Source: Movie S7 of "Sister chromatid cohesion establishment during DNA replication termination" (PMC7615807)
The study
The authors use Xenopus laevis egg extracts to replicate single linear λ DNA molecules tethered to a glass surface, and image fluorescent replication proteins and cohesin, the ring complex that holds sister DNAs together, to learn what happens when they meet.

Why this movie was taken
It belongs to the experiments on replication termination with replisome disassembly blocked by a p97 inhibitor (NMS-873, 200 µM). No cells are filmed. The narrow strip is a view of tethered DNA, probably one molecule lying along its length. Recombinant cohesin labelled with JF646 was loaded before replication. Replisomes are labelled with LD555-GINS, a part of the CMG helicase, added to GINS-depleted extract. Two colours appear, green and magenta. The key for this movie is not given; another movie of the paper shows JF646-cohesin in magenta, so green is probably LD555-GINS, but this is unsure. The DNA itself has no stated label. 45 frames; frame interval and scale are not stated.

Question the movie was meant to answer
When replisome disassembly is inhibited, how do labelled replisomes and pre-loaded cohesin behave on the DNA over time, including where replication forks meet?

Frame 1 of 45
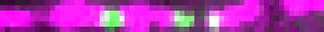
The filmed DNA already carries both cohesin and what are probably active replication forks. I take the more abundant signal to be JF646-cohesin and the discrete spots to be LD555-GINS; that assignment follows another movie of the paper and is not certain here. GINS, Cdc45 and Mcm2-7 form the CMG helicase, which travels along the leading-strand template and unwinds the duplex, so each GINS spot should mark one or more replisomes. Cohesin is a ring that can encircle DNA and, in other work, slides along it. A fork reaching a ring might pass it, push it ahead, stall or evict it; passage could leave both sisters inside one ring. When converging forks meet, CMG is normally ubiquitylated and extracted by p97. NMS-873 blocks that extraction, so replisomes should stay on the DNA after meeting, showing where cohesin ends up.

Cohesin occupies several broad stretches here, consistent with many rings, though saturation prevents counting. Three GINS foci stand among them: two are GINS-rich and border cohesin, while the third overlaps it at the edge of another stretch. The interval between the second and third holds little cohesin. Whether any two foci are sister forks from one origin, and which way each moves, one frame cannot tell.

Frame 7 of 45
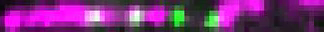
Two origins have fired, and each of the two GINS-rich foci has resolved into a pair of separating sister replisomes. Each focus therefore held at least two replisomes, while the third focus vanished by the next frame and was not a lasting one. The outermost forks keep travelling apart, and the one on the right reaches the next cohesin stretch. The two inner forks face each other. After the initial split they advance little, and the right-hand one even drifts back slightly, perhaps through DNA movement.

Cohesin thins between each sister pair, most clearly in the right bubble, and remains ahead of the forks. The patch between the inner forks narrows, while the stretch ahead of the leftmost fork shifts outward and fills a former gap. That fits replisomes pushing mobile rings ahead, although eviction or bleaching could contribute to the thinning. Some cohesin remains behind the leftmost fork, so a few rings may have been passed. The inner forks have not met.

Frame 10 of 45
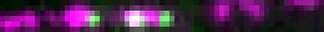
The two inner forks are converging, with cohesin trapped between them. The right inner replisome does most of the travelling, mainly in the last frame, while its partner hardly moves. The intervening cohesin shortens but stays bright, and some overlaps the left inner replisome. This favours forks pushing mobile rings into a shrinking unreplicated segment over wholesale eviction. The forks remain separate, so termination has not begun.

The leftmost replisome pauses, with cohesin concentrated just ahead of it and a sparser zone beyond. Perhaps packed rings hinder it, but stretched DNA or chance pausing could do the same. Most of the faint cohesin behind it has gone, which weakens my earlier suggestion that a few rings were stably passed.

The rightmost GINS focus advances to the cohesin edge, shifts off the DNA's line, then vanishes. Cohesin there persists but dims. NMS-873 should block p97-driven unloading, so bleaching, DNA breakage or running off an end are candidates; this movie cannot distinguish them.

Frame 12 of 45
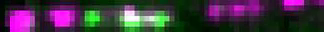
The cohesin ahead of the leftmost replisome moves off on its own, while the replisome stays put. In frame 10 the rings abutted this GINS focus. Over the next two frames the whole patch slides outward and opens a clear gap, and the farther cohesin gathers into a compact patch. This shows cohesin can move without a fork in contact, probably by sliding, though slack in the DNA could contribute. Because the replisome does not advance into the vacated stretch, my suggestion that packed rings were holding it back is weakened.

Between the inner forks, the right replisome creeps slightly toward its partner. Cohesin between them fades, but the patch at the left inner replisome persists, and by frame 12 mixed GINS and cohesin signal bridges the two foci. The rings may be redistributing toward the replisomes, although some loss or bleaching is possible. Two GINS foci can still be distinguished, so fork meeting looks close but is not established.

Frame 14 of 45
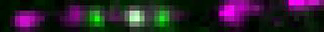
Cohesin trapped between the inner forks has gathered at the left replisome, but those forks have not met. The bridge of mixed signal clears by frame 13, leaving two separate GINS foci. By frame 14 the left focus coincides with a compact cohesin spot, while its partner carries almost none. The foci draw only slightly closer, so my last note overstated how near they were to meeting. Perhaps the rings have slid against one replisome and cluster there; some may have been lost, and co-localisation cannot show whether they lie ahead of, at or just behind the fork.

Beyond the leftmost replisome, the detached cohesin patch swings partly back toward it and dims. The replisomes and far-left cohesin shift the same way, so DNA motion contributes, but the patch moves farther, as sliding rings might. The cohesin stretch on the right brightens and condenses with no fork nearby, arguing against bleaching or loss as the whole explanation for its earlier dimming. Faint cohesin now lies behind two forks, inside the left bubble and just behind the right inner replisome. Both patches are on DNA already copied, so they might be rings those forks passed before any meeting.

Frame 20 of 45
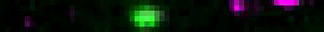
The converging inner forks have probably met, with their replisomes staying on the DNA. The right replisome again does most of the approach, steadily closing the gap until the two GINS foci touch in frame 19 and form one broad, bright focus in frame 20. Optical overlap alone does not prove that the last parental DNA was unwound, and one frame is too short to show that CMG resists extraction.

Trapped cohesin stays with the left inner replisome until frame 18. In frame 19 most of it overlaps the right one, and by frame 20 a dim remnant overlaps and flanks the merged focus. A fainter patch trails just behind the right inner fork throughout this approach and brightens in frame 19, and another trails the leftmost fork until frame 18. A few rings may thus already sit on replicated DNA before the forks meet, perhaps joined by more at meeting, while much signal is lost or dark.

The leftmost replisome resumes travelling outward as the cohesin ahead of it fades, then disappears in one step at frame 20. Cohesin farther out is still there in frame 20, shifted slightly inward along with the merged focus, and the merged focus is no brighter than its two parents together. Recoil of broken DNA carrying this replisome into the merge is therefore unlikely; GINS loss or bleaching is simpler, with the inward shift perhaps a modest loss of DNA tension.

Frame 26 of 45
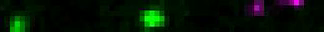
The replisomes stay on the DNA after the probable fork meeting, as expected if p97 cannot extract CMG. The merged GINS focus persists through all six frames, tightening into a compact spot with no sustained outward fork movement. It drifts slightly rightward, and faint cohesin to its left and the nearer cohesin patch to its right drift the same way, so DNA motion probably explains it.

Cohesin at the meeting site dwindles. Until frame 23 a dim signal overlaps the merged focus and a faint patch sits beside it, on DNA already copied by the right inner fork; both drop together to background in frame 24. A few rings may have stayed at the meeting site and on replicated DNA, but lasting retention is not shown; sliding away, release or bleaching could end the signal. To the left, a very faint cohesin spot comes and goes near where the leftmost replisome was last seen, so perhaps one or a few rings remain on DNA that the left forks have copied. Cohesin farther right dims and fluctuates without a replisome, though it lies partly at the view's edge.

A bright GINS focus appears abruptly at the far left in frame 26. It lies off the DNA's line and farther out than the missing leftmost replisome's earlier pace would have carried it, so it is more likely a passing or newly arrived GINS complex than that replisome returning.

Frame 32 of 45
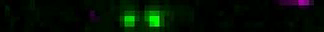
The two replisomes at the probable meeting site separate again while both keep their GINS, so neither appears to have been unloaded. The merged focus stays compact until frame 29, broadens leftward in frames 30 and 31, and resolves by frame 32 into two foci, with the right one near the original site. In other work, converging CMGs pass each other and appear to move onto duplex DNA (PMC8682755), as they can because they encircle opposite strands. Such movement could explain the split, but these foci carry no identity, so retreat without passing, DNA breakage or relaxation, and sister DNAs moving apart also fit.

A trace of cohesin returns inside the merged focus in frames 27 to 29, so its absence in the preceding frames was not proof of loss; it cannot be seen at either replisome once they separate. A faint spot to their left recurs from frame 28, slightly nearer the meeting site than before, perhaps one or a few rings on DNA copied by the left inner fork. The nearer right-hand cohesin patch is lost at frame 27, while the farther one dims and returns at the view's edge, so its dimness need not mean loss.

The far-left GINS focus lasted only frame 26, so it says little about the lost leftmost replisome.

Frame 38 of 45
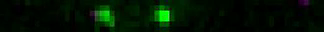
One replisome travels steadily away from the probable meeting site while the other stays behind, and both keep their GINS, so CMG remains on the DNA and at least one may still be translocating. The left GINS focus moves outward through almost every frame, at first about as fast as the right inner fork made its final approach, but its partner holds position until it steps outward in frames 37 and 38. Such gradual, one-sided motion fits active travel better than recoil or drift of the whole molecule, although slow relaxation of the DNA or separating sister molecules remain possible. The right inner fork did most of the earlier travelling, so this leftward mover could be that same replisome, having passed its partner and now running along copied duplex. The foci carry no identity to prove it.

A trace of cohesin overlaps the left replisome in frames 34 and 35, close to the detection limit. The faint cohesin farther left, unseen as a separate spot after frame 32, is visible again in frame 38, now touching the replisome's leading edge. It lies about where it was before, so the replisome has probably caught up with a few rings on replicated DNA; one frame cannot show pushing.

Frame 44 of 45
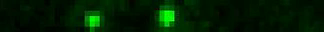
Both replisomes still hold their GINS long after the probable fork meeting, and the left one keeps moving away, though more slowly. Its GINS focus edges outward in most frames and the gap to its partner widens. The right replisome also shifts slightly outward until about frame 41 and then holds there. The left focus still covers more distance, which favours a CMG translocating on copied DNA with p97 unable to extract it, but because both foci spread for several frames, slow DNA relaxation or sisters moving apart is harder to exclude than before. Weaker GINS spots between the two in frames 40 and 43 last one frame each, while the general GINS background rises, so they are probably brief visitors.

Cohesin stays at the left replisome's front, as overlap in frame 39 and as a faint rim in frame 40, then becomes almost undetectable. The rings barely moved as GINS closed in, so contact is likely but pushing is not shown. The right-hand cohesin also disappears after frame 39, with no replisome near it. Bleaching could explain both losses, as could release or movement out of view, so the final absence of signal does not show that forks evicted cohesin.

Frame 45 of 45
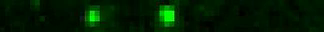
Both replisomes still carry GINS in the last frame, so CMG has outlasted the probable fork meeting to the end of the movie, as expected when p97 cannot extract it. The distance between the two foci along the DNA is essentially unchanged. The left focus shifts mainly sideways, across the DNA's length, which fits fluctuation of a tethered molecule and not helicase travel. One frame cannot tell whether its slow outward movement has stopped.

Cohesin is almost gone from view. The one exception is a barely detectable speck just ahead of the left replisome, too weak to prove that a ring is still there, though it sits where a pushed ring would be. Earlier frames showed rings gathering between converging forks and faint signal on probably replicated DNA both before and after they met, so pushing with occasional passage behind the forks is plausible. The final loss of signal cannot separate release or sliding away from bleaching. The very faint GINS-channel signal at the far left is too weak to count as a returning replisome.

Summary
Each CMG helicase, marked here probably by GINS, unwinds DNA at a replication fork, while cohesin rings encircle the DNA and can slide. At frame 1, cohesin covers long stretches of the DNA. By frame 7, two origins have each produced a pair of separating replisomes, with cohesin thinned between sisters and retained ahead of forks. From frames 7 to 20, the two inner forks converge, mostly through movement of the right one. Cohesin between them is confined to a shrinking segment and gathers at the left replisome by frame 14; from then on, fainter cohesin trails behind the right inner and leftmost forks. The inner GINS foci merge at frames 19–20, probably as the forks meet, with dim cohesin at and beside them until frame 23 and a trace in frames 27–29. The outer replisomes are lost from view, the right by frame 10 and the left at frame 20; a far-left GINS focus in frame 26 lasts one frame. The merged focus resolves into two by frame 32. The left one travels outward until about frame 44, meeting a few rings in frames 38–40, while the right one shifts outward less. Both retain GINS at frame 45. Cohesin is almost undetectable at the end. Intervals are not stated, so rates are unknown.

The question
The movie answers this partly. GINS stays on the DNA from the probable fork meeting (frames 19–20) to frame 45. In Movie S4, described as showing CMG disassembly, merged inner foci vanish in a single step within about five frames, while an outer fork on the same DNA stays bright for at least nineteen more. The long persistence here is therefore what blocked p97 extraction predicts, though this compares single molecules and the intervals may differ. Before meeting, cohesin behaves mainly as a mobile obstacle confined ahead of forks (frames 7–14), as in reconstituted yeast reactions, where CMG mostly pushes cohesin and sometimes passes it (PMC7619401). Here too, faint cohesin lies behind forks before they meet (frames 14–19), so some rings may have been passed earlier and more transferred at meeting. This does not show stable cohesion, because ring topology and DNA are invisible, and cohesin also fades where no fork is near. The channel assignment is inferred, but the paper's other LD555-CMG movies fit it.

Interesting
1. The merged replisomes separate, and one moves steadily away (frames 29–44). The authors' caption reads this as converging replisomes bypassing one another, with one still pushing a cohesin. The mover's pace at first matches the right inner fork's final approach, which fits passing; in reconstituted reactions converging CMGs can cross, one pushing cohesin across the other (PMC7619401). Contact with cohesin in frames 38–40 is visible, but sustained pushing is not clear here. I am fairly confident of the motion and less so of passing. Marking individual replisomes with two GINS colours and imaging the DNA would separate passing from retreat, DNA relaxation or sister separation.

2. Convergence is lopsided: the left inner fork barely advances while its partner travels (frames 7–20). Cohesin gathered at the left fork might impede it, but DNA tension or chance pausing could too, so confidence is low. Fork speeds could be compared across many molecules with and without loaded cohesin.

3. A cohesin patch leaves a stationary replisome and later swings partly back (frames 10–14). Single cohesins diffuse rapidly on DNA in other work (PMC5167347); here rings may slide as a group, perhaps held together by cohesin–cohesin contacts. I am fairly confident that the patch moved relative to the replisome, but unsure that the rings are linked. Tracking sparsely labelled cohesin on unreplicated DNA, with fixed DNA markers and matched illumination, would test sliding and measure bleaching.

